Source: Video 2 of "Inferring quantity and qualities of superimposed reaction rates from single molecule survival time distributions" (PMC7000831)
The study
The authors develop a computational method (GRID) that infers dissociation rates from how long single fluorescent molecules stay visible, allowing for photobleaching. They test it on simulations and on the transcription factor CDX2 in living cells.

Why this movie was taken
It is an example of the live-cell single-molecule imaging that supplies the CDX2 data. Mouse NIH3T3 cells carry a stably integrated, doxycycline-induced Halo-CDX2, sparsely labelled with SiR dye so that individual molecules can be detected as spots. One greyscale channel is shown: SiR fluorescence, excited at 638 nm with highly inclined illumination, 50 ms exposure, cells at 37 °C. A spot can vanish because its molecule leaves, moves away or bleaches. Data were recorded at several time-lapse conditions, from 50 ms up to 9 s per frame; which one this movie shows is not stated. There is a single panel with 135 frames and no printed clock. The white outline and the length of the scale bar are not explained in the available text.

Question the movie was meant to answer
Where do single CDX2 molecules appear, do they stay in place or move, and how long does each remain visible?

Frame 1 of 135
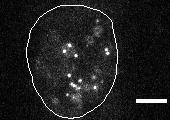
CDX2 is a homeodomain transcription factor that finds its target sites by alternating fast diffusion through the nucleus with binding to DNA. In other transcription factors, brief contacts with nonspecific sequence last a second or less, while specific binding can last many seconds. Fibroblasts do not normally depend on CDX2, so this NIH3T3 cell makes it as a doxycycline-induced Halo fusion, and only a few copies carry SiR dye. The experiment asks how long each labelled copy stays put, since the spread of those survival times encodes the dissociation rates once bleaching is allowed for.

At the start, roughly a dozen CDX2 molecules are held still enough during the 50 ms exposure to focus their light into compact spots, most likely because they are bound to chromatin. All lie inside the outline, which probably marks the nucleus. They are unevenly spread: three sit together in the upper centre, two lie side by side near one edge, and a looser group, some overlapping, occupies the lower half. Fainter, blurred patches are probably molecules that are out of focus or moving during the exposure. One frame cannot separate stable from passing binding; that needs each spot's persistence.

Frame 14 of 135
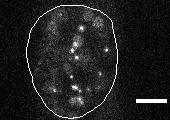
CDX2 molecules are sorting into long and short stays, as expected if a factor samples many sites but is held firmly at only a few. Of the original upper-centre trio, two sites are empty within a few frames, while the third still holds a spot after small shifts. One member of the edge pair also persists; its first partner goes, and other molecules appear beside it, then vanish. A single spot below the centre and part of the lower cluster last too, creeping by amounts compatible with chromatin or nuclear motion.

Elsewhere, molecules appear at new positions for only one or two sampled frames, probably brief contacts, although bleaching or leaving focus would look the same. A spot could also be replaced by another molecule at or near the same site. Fresh arrivals show that the nucleus still supplies unbleached CDX2. Because the frame interval is unknown, these stays cannot be given in seconds.

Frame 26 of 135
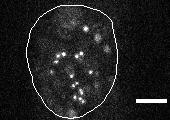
CDX2 binding keeps its two-speed pattern: a few sites hold a molecule through the whole interval while others turn over from one frame to the next. The survivor of the upper-centre trio and the single spot below it remain nearly stationary, so they are good candidates for stable, perhaps specific, binding. At the lower end of the nucleus, a diffuse patch gives way to compact spots that then largely stay put, as if molecules there had bound or come into focus.

The long-lived edge molecule changes in another way: in the last two frames its compact spot becomes a broad patch at the same place. Its peak dims but its total light hardly changes, as expected if the same held molecule moved out of focus. Bleaching with a mobile molecule arriving in the same frame is possible but less likely, so losing the spot need not mean dissociation. Around the upper-centre survivor, groups of molecules appear and mostly vanish within one or two frames, probably brief contacts or confined movement. Spot numbers have not fallen, so bleaching has not yet depleted the labelled pool.

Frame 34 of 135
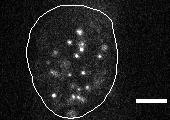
Some sites keep CDX2 through this whole interval, while most of the nucleus keeps exchanging molecules, consistent with stable binding alongside brief sampling. The main burst comes early: about a dozen molecules crowd the middle of the nucleus around the upper-centre survivor for one frame, and most are gone two frames later, probably brief visitors. The survivor itself remains almost motionless throughout. The single molecule below it also stays, but dims near the end, perhaps through a small focal shift.

A new longer stay begins to the right of that molecule: one spot disappears and another appears a short distance away, then holds. This could be one molecule rebinding nearby or a second arriving. The trio on the left instead blurs and re-forms before fading, suggesting local movement or repeated contacts.

The broad patch near the right edge keeps its place, favouring an out-of-focus but still-held molecule over a freely mobile replacement, though successive visitors remain possible. A similar patch persists at the lower tip. Fresh molecules still appear, so bleaching has not visibly exhausted the labelled pool.

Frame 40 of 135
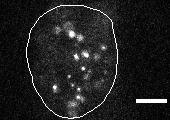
CDX2 is still held at a small set of sites while most of its partners turn over. The upper-centre survivor, the single molecule below it and at least three molecules in the lower group keep nearly the same positions throughout, whereas spots around the survivor are redrawn almost every frame. The molecule below regained brightness after its earlier dimming, so that dip was not a loss. Its spot smears for one frame, perhaps through local motion or an overlapping visitor.

The broad patch near the right edge sharpens back into a compact spot at the same place, strengthening the reading that it was bound but out of focus, although a replacement remains possible.

A bright molecule at the lower left shifts upward over several frames while nearby sites barely move. That rules out whole-nucleus drift and suggests motion of local chromatin, or repeated rebinding. The stay noted to the right of the central molecule has ended: spots now appear at scattered positions there, as if molecules rebind or replace one another. One lower-group member also disappears, by departure, bleaching or defocus.

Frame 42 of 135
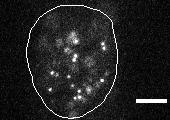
CDX2 keeps a persistent bound set while other molecules redistribute within a frame or two. A molecule near mid-nucleus, one near the right edge, a dim one below centre and at least two in the lower chain stay close to their positions. Another lower-chain spot blurs, then sharpens in place, as expected for a held molecule with a brief focal change, though replacement is possible.

Close neighbours are the main new feature. The mid-nuclear spot elongates, then resolves into two, and the edge and lower-chain molecules each gain an adjacent spot. These are probably separate copies binding nearby, perhaps in accessible chromatin, but chance proximity cannot be excluded.

The bright upper-centre position empties as a spot appears a short distance below it and lasts into the current frame; it could be a rebinding molecule or a new arrival. Broad patches near the top last one frame, so they probably report mobile or defocused molecules. A new lower-right spot persists for two frames.

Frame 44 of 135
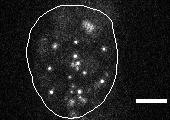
CDX2's paired neighbours are already separating into long and short stays. The mid-nuclear, right-edge and lower-right molecules, and the molecule just below the emptied upper-centre position, remain within a small distance of their sites through all three frames. The mid-nuclear and edge companions do not: the first shifts slightly, then gives way to a cluster just below, while the second's site empties as a spot appears farther up for one frame. These could be local rebinding or fresh arrivals, so proximity does not imply equal binding strength.

Two spots on the left side step in opposite directions, then nearly settle. Whole-nucleus drift cannot explain that; chromatin motion, short-range rebinding or replacement could.

In the lower chain, one spot stays bright while the one below dims and spreads, probably by defocus or movement. Near the top right, faint haze is followed by a brighter, tighter patch, perhaps CDX2 approaching focus, though different molecules could produce the same sequence.

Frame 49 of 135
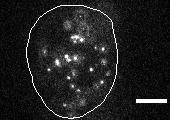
CDX2 is still held at a stable subset of sites, while a mobile fraction keeps visiting the nuclear centre. The mid-nuclear, right-edge, lower-right and dim below-centre molecules, and one on the left, stay almost put in every frame. The molecule below the old upper-centre site also holds, until a cluster in the current frame hides its identity.

Around the mid-nuclear molecule, companions take new positions almost every frame: a pair, then a chain, then a doublet beside it. That suggests brief binding, rebinding or exchange near a stable neighbour, though one fast molecule and several look alike.

The lower-left molecule holds, then shifts in steps toward the lower tip and dims. Its neighbours barely move, so this is probably serial rebinding or replacement.

The bright lower-chain spot dims abruptly but remains in place, perhaps because one of two overlapping dyes bleached or left, or focus changed. The top-right patch vanished without sharpening, so it was probably mobile, not settling into focus.

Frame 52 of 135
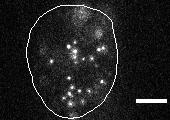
CDX2 keeps its bound subset while the crowded zones disperse and re-form elsewhere. The right-edge, lower-right and below-centre molecules and two in the lower chain stay close to their sites in every frame. The mid-nuclear site also remains occupied, though overlapping neighbours hide its molecule for a frame, so replacement is possible.

The upper-centre cluster collapses within one frame to a single spot, which dims but stays put. This is probably the molecule the cluster had hidden, its companions having been brief visitors. By the current frame, new spots lie between it and mid-nucleus.

On the left, a row of spots breaks up and one patch smears into a streak, probably CDX2 moving during the exposure; the steady left molecule is no longer identifiable there.

Near the lower tip, a spot steps back upward, reversing its earlier course. That argues against directed movement and favours local rebinding or replacement. Several molecules then appear around it, so the labelled pool is still supplying visitors.

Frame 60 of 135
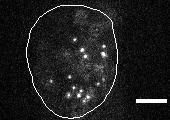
CDX2 gives up its longest-watched mid-nuclear site while a neighbour binds next to it. The original mid-nuclear molecule, in place since the start of the movie, dims over its last frames and its site is then empty. Fading favours drift out of focus, but dissociation or bleaching remains possible. A second molecule just to its right, already present as the interval opens, stays put and becomes the main mid-nuclear spot; overlooking the change would turn two stays into one. A smear below them lasts one frame, probably a mobile molecule.

The upper-centre molecule dims and recovers, then stands alone once visitors disperse. It is the spot the earlier cluster had hidden, so this is a continued stay and a good candidate for stable binding. The below-centre and right-edge sites and two in the lower chain also stay occupied with only small shifts, though neighbours briefly hide some of them.

The steady lower-right molecule fades into haze, then two dim spots occupy its neighbourhood, through defocus and return, rebinding nearby or new arrivals. Spots keep reappearing at the lower left. The current frame holds fewer spots, but counts fluctuate too much to show bleaching.

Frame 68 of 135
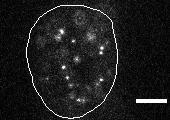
CDX2 loses the newer of its two mid-nuclear stays, while a long stay begins at the upper left. The newer molecule, which took over as the main mid-nuclear spot after the original faded, keeps its place through a surge of visitors and is still compact and bright in its last frame; in the next its site is almost dark. Going without fading favours dissociation or bleaching over slow defocus. The diffuse spot now beside it lies close to the original molecule's site, so CDX2 may be revisiting there, or a different molecule may be out of focus.

The upper-left molecule appears during the surge and holds, recently joined by a fainter neighbour. The upper-centre molecule barely moves, strengthening its case for stable binding, and the below-centre and right-edge molecules persist too. The edge molecule's companion now stays close by, unlike its short-lived predecessors.

The two lower-right spots keep recurring at the same positions, so they probably mark two separate sites. One disappears briefly and returns, through dye blinking, defocus or renewed binding. The lower chain thins to a few dim spots, but the earlier surge shows that visible counts still fluctuate with visiting CDX2, so this is not clear evidence of bleaching.

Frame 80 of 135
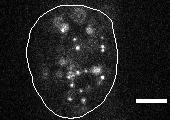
CDX2's long-stay molecules outlast another round of visitors, and now share a slight motion. Upper-centre, edge-pair, lower-right and two below-centre molecules all shift a little upward and to the right in later frames. This common shift points to movement of the nucleus or stage rather than rebinding. The edge pair also draws slightly closer, probably through local chromatin motion, while the lower-right molecule dims and recovers.

A molecule settles just below the upper-centre one by mid-interval and then holds, a new candidate for stable binding. The bright spot just above the below-centre pair instead steps downward once, holds briefly, and is lost.

The upper-left molecule dims, then broadens near its site, probably moving out of focus. Near the top, a faint ring persists throughout, so at least this haze is probably held CDX2 lying out of focus, not a mobile molecule. Elsewhere, a crowd forms mid-nucleus, disperses, and another appears lower down, showing that labelled molecules remain available.

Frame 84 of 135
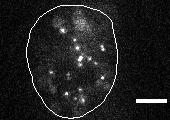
CDX2 loses one of its longest-held molecules abruptly while visitors crowd back into mid-nucleus. The lower member of the below-centre pair, in place since early in the movie, stays compact, bright and nearly fixed until the last frame, when its site is empty, so dissociation or bleaching is more likely than slow defocus. The upper member, the single below-centre spot followed from the start, remains: it dims as a neighbour appears beside it, but its site stays occupied. A molecule farther down and to the right dims and recovers in place. Both upper-centre molecules, the edge pair and the lower-right molecule also remain, strengthening the case for stable binding.

The edge pair gains a companion for three frames; this stays close but changes position and is then gone, suggesting brief binding or local rebinding. Mid-nucleus fills from scattered spots to a cluster that rearranges every frame, so visitors keep exchanging beside stable sites.

The upper-left molecule becomes compact again at the same site, supporting held CDX2 that had drifted out of focus, though replacement is possible. The ring near the top spreads into haze, and a larger patch lies lower, which weakens the earlier reading of one fixed, defocused molecule there.

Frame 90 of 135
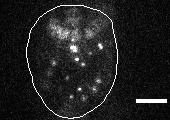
CDX2 keeps its upper-centre and edge pairs bound, but the lower-right molecule's long stay ends. It is compact and bright three frames into the interval, then its site is empty, so dissociation or bleaching is more likely than slow defocus. The spots seen afterward lie clearly lower or to the left, probably other molecules or local rebinding. A steady lower-left molecule disappears similarly one frame later.

The mid-nuclear crowd thins to two neighbouring spots that last for several frames, new candidates for stable binding as visitors leave around them. Retained molecules in several regions also drift slightly leftward, probably through nuclear or stage motion.

The upper-left molecule varies in shape beside haze, then its compact spot gives way to a broad band. Defocus, loss or overlap could explain this. Haze spreads across the upper nucleus, most likely CDX2 out of focus or moving during exposure. With fresh visitors still appearing, the labelled pool is not exhausted.

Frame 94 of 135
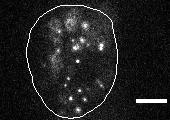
CDX2's retained set holds while visitors flood the upper nucleus, then redistribute. One member of the mid-nuclear pair stays compact throughout, but the other's site is empty in the next frame, so I was too quick to call both candidates for stable binding. A different neighbour lasts a single frame. The cluster below the upper-centre spot resolves into two, then leaves one that persists near its site, while a row of spots appears above and regroups, probably brief binding and exchange.

The edge pair changes its tilt as its members shift sideways in opposite directions. That suggests local chromatin motion or replacement, and cannot be common drift. Mid-nuclear and lower molecules do share a slight downward shift, probably nuclear or stage motion.

A compact upper-left spot emerges where the band lay and holds for four frames, as would a bound molecule hidden by haze or defocus, although it could be new. A dim lower-left molecule sharpens in place, probably entering focus, and another appears near the lower tip for the last two frames.

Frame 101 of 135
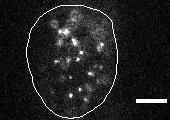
CDX2 keeps its bound framework while a surge of visitors spreads through the nucleus and regroups. The mid-nuclear molecule and three in the lower group stay compact or recover near their sites. Two of those four creep upward while one barely moves, so local chromatin motion or nuclear deformation is likelier than pure stage drift.

The edge pair tilts further in small steps, favouring chromatin motion over the replacement I had left open, and its lower member then blurs, probably by defocus. The upper-left site also stays occupied as companions appear in different positions around it, suggesting brief binding or local rebinding.

Of the two recurring upper-centre spots, the upper remains close to its site. A cluster then hides the lower one, whose site is empty when it contracts, so the ending is ambiguous. The lower-tip molecule goes after its brief stay. Right of below-centre, spots recur at shifted positions, as if CDX2 rebinds or is replaced.

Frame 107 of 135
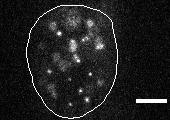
CDX2's visitors clear from much of the upper-left crowd, leaving the molecule it had surrounded. That molecule stays near its site and ends as a compact, isolated spot, strengthening the case for a long stay. The mid-nuclear and right-of-centre molecules also persist, while a spot on the left holds for three frames, steps away and is lost, either rebinding once or being replaced.

Two broad patches near the top keep their places for at least six frames, so they are probably chromatin-held CDX2 out of focus. The upper-centre molecule becomes hard to separate from its blurred neighbours. The edge pair blurs, then resolves nearly side by side, consistent with continued local motion or exchange of its lower member.

In the lower group, one spot disappears for one frame and returns at its site, through blinking, defocus or renewed binding. A dim neighbour sharpens in place, while another spot wanders and skips a frame, favouring rebinding or replacement there.

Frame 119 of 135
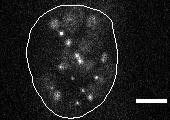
CDX2 loses two of its longest upper stays, the right-edge pair and the upper-centre molecule, while several other molecules remain bound. The edge pair spreads, blurs and separates, leaving one dim spot; that site then empties, with only a diffuse patch below it. The upper-centre molecule also weakens, and by the current frame its site is dark; the nearest spot lies clearly to its left, probably another molecule or rebinding. Gradual weakening makes movement out of focus as plausible as departure or bleaching in both cases.

The upper-left and below-centre molecules and the uppermost of the lower group stay near their sites. All creep rightward by similar amounts, probably through nuclear or stage motion. Mid-nucleus fills with a bright cluster, becomes a shifting chain, then thins to two spots that keep their places, so most companions were probably brief visitors.

The right-of-centre site empties early. Later spots nearby appear at scattered positions and skip a frame, favouring new arrivals or rebinding over one continuous stay. The lowest molecule's site also empties, and a spot later appears displaced to the right by more than the common shift.

Near the top, the two broad patches largely recur in place, supporting held CDX2 out of focus.

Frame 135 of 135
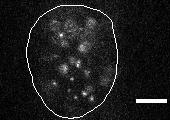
CDX2 ends the movie as it began, with a few long-held molecules among constantly changing visitors. The upper-left and below-centre molecules and the uppermost of the lower group stay close to their sites in every sampled frame, although the below-centre one brightens and then dims. Their small shifts differ in size and direction, suggesting local chromatin motion on top of any common drift.

The mid-nuclear pair is lost early. Later spots there form new arrangements each time, so these are probably fresh arrivals or local rebinding. Just above and to the right, a broad patch keeps its place to the end, probably held CDX2 out of focus. A compact spot beside it changes position, then is gone. A compact cluster left of centre becomes a patch, through defocus or exchange. The right-edge patch disappears without sharpening, so how that stay ended remains unresolved.

Labelled CDX2 is still arriving, so bleaching has not emptied the pool. Long and short stays clearly coexist, but this movie alone cannot turn them into dissociation rates.

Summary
CDX2 searches the nucleus by mixing brief contacts with longer binding, and this cell shows both throughout. Of the brighter spots that could be linked from frame to frame, nearly four in five are seen in one frame only. About one in twenty lasts seven frames or more, and those few supply half of all sightings.

Visitors repeatedly crowd the upper-centre and mid-nucleus, rearrange within a frame or two and disperse, notably around frames 28, 49, 84–90 and 96–101.

Long stays end in different ways. The original mid-nuclear molecule fades and is gone after frame 57. Its neighbour vanishes abruptly after 65, the lower of the below-centre pair after 83 and the lower-right one after 86, suggesting dissociation or bleaching. The right-edge molecule blurs near frames 25–36 without losing total light, then sharpens, so it was probably held out of focus. It and the upper-centre molecule, held from 41, are lost by 119. An upper-left site, first occupied at frame 61, holds a spot, with intervals of blur, to frame 135.

The upper nucleus grows hazier from about frame 70, peaks near 86–95 and partly clears, probably with defocused or mobile CDX2. New arrivals continue to the end, so the labelled pool is not exhausted. Times in seconds are unknown.

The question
Partly answered. Single CDX2 molecules appear inside the outline, unevenly: mostly in the upper-centre and mid-nucleus, lower group and right edge, with the upper left occupied from frame 61. Many stay nearly in place, creeping with chromatin or the nucleus. Others change position or blur between frames, although rebinding and replacement can look like movement.

Visibility ranges from one frame to, at the below-centre site, nearly the whole movie: a spot is found there in all but three of 135 frames, drifting only slowly. The right-edge site (frames 1–118), upper-centre (41–118), the lower of the below-centre pair (5–83) and the upper left (61–135) follow. Continuous identity is not proven for any. The unknown interval prevents durations in seconds, and one movie cannot separate dissociation from bleaching, defocus or replacement.

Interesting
First, sightings shift within the nucleus. Bright spots in the upper-centre and mid-nucleus rise from three or four per frame early on to about nine around frames 96–100, then fall again, while the lower group drops from about six to three. CDX2 could be redistributing or revisiting accessible chromatin, but a slow tilt or change of focal depth would do the same. I am fairly sure of the shift, but not of its cause. Imaging in three dimensions, alongside Halo alone and a DNA-binding mutant, would test this.

Second, neighbouring held molecules move differently: the right-edge pair changes its tilt over frames 90–101, and some lower-group members creep while another barely moves. This probably reports local chromatin motion or nuclear deformation. I am moderately sure, since replacement can mimic it. Tracking CDX2 with labelled chromatin loci in three dimensions would help.

Third, the below-centre site stays occupied almost throughout, while the partner just below it is lost at frame 84. It could mark one very stable molecule or a site used by successive molecules. Near-unbroken occupancy and slow drift favour a single long stay, but its spot is dimmer later and smears at frame 85, so I am unsure. Two-colour sparse labelling with a chromatin fiducial could reveal exchange there.

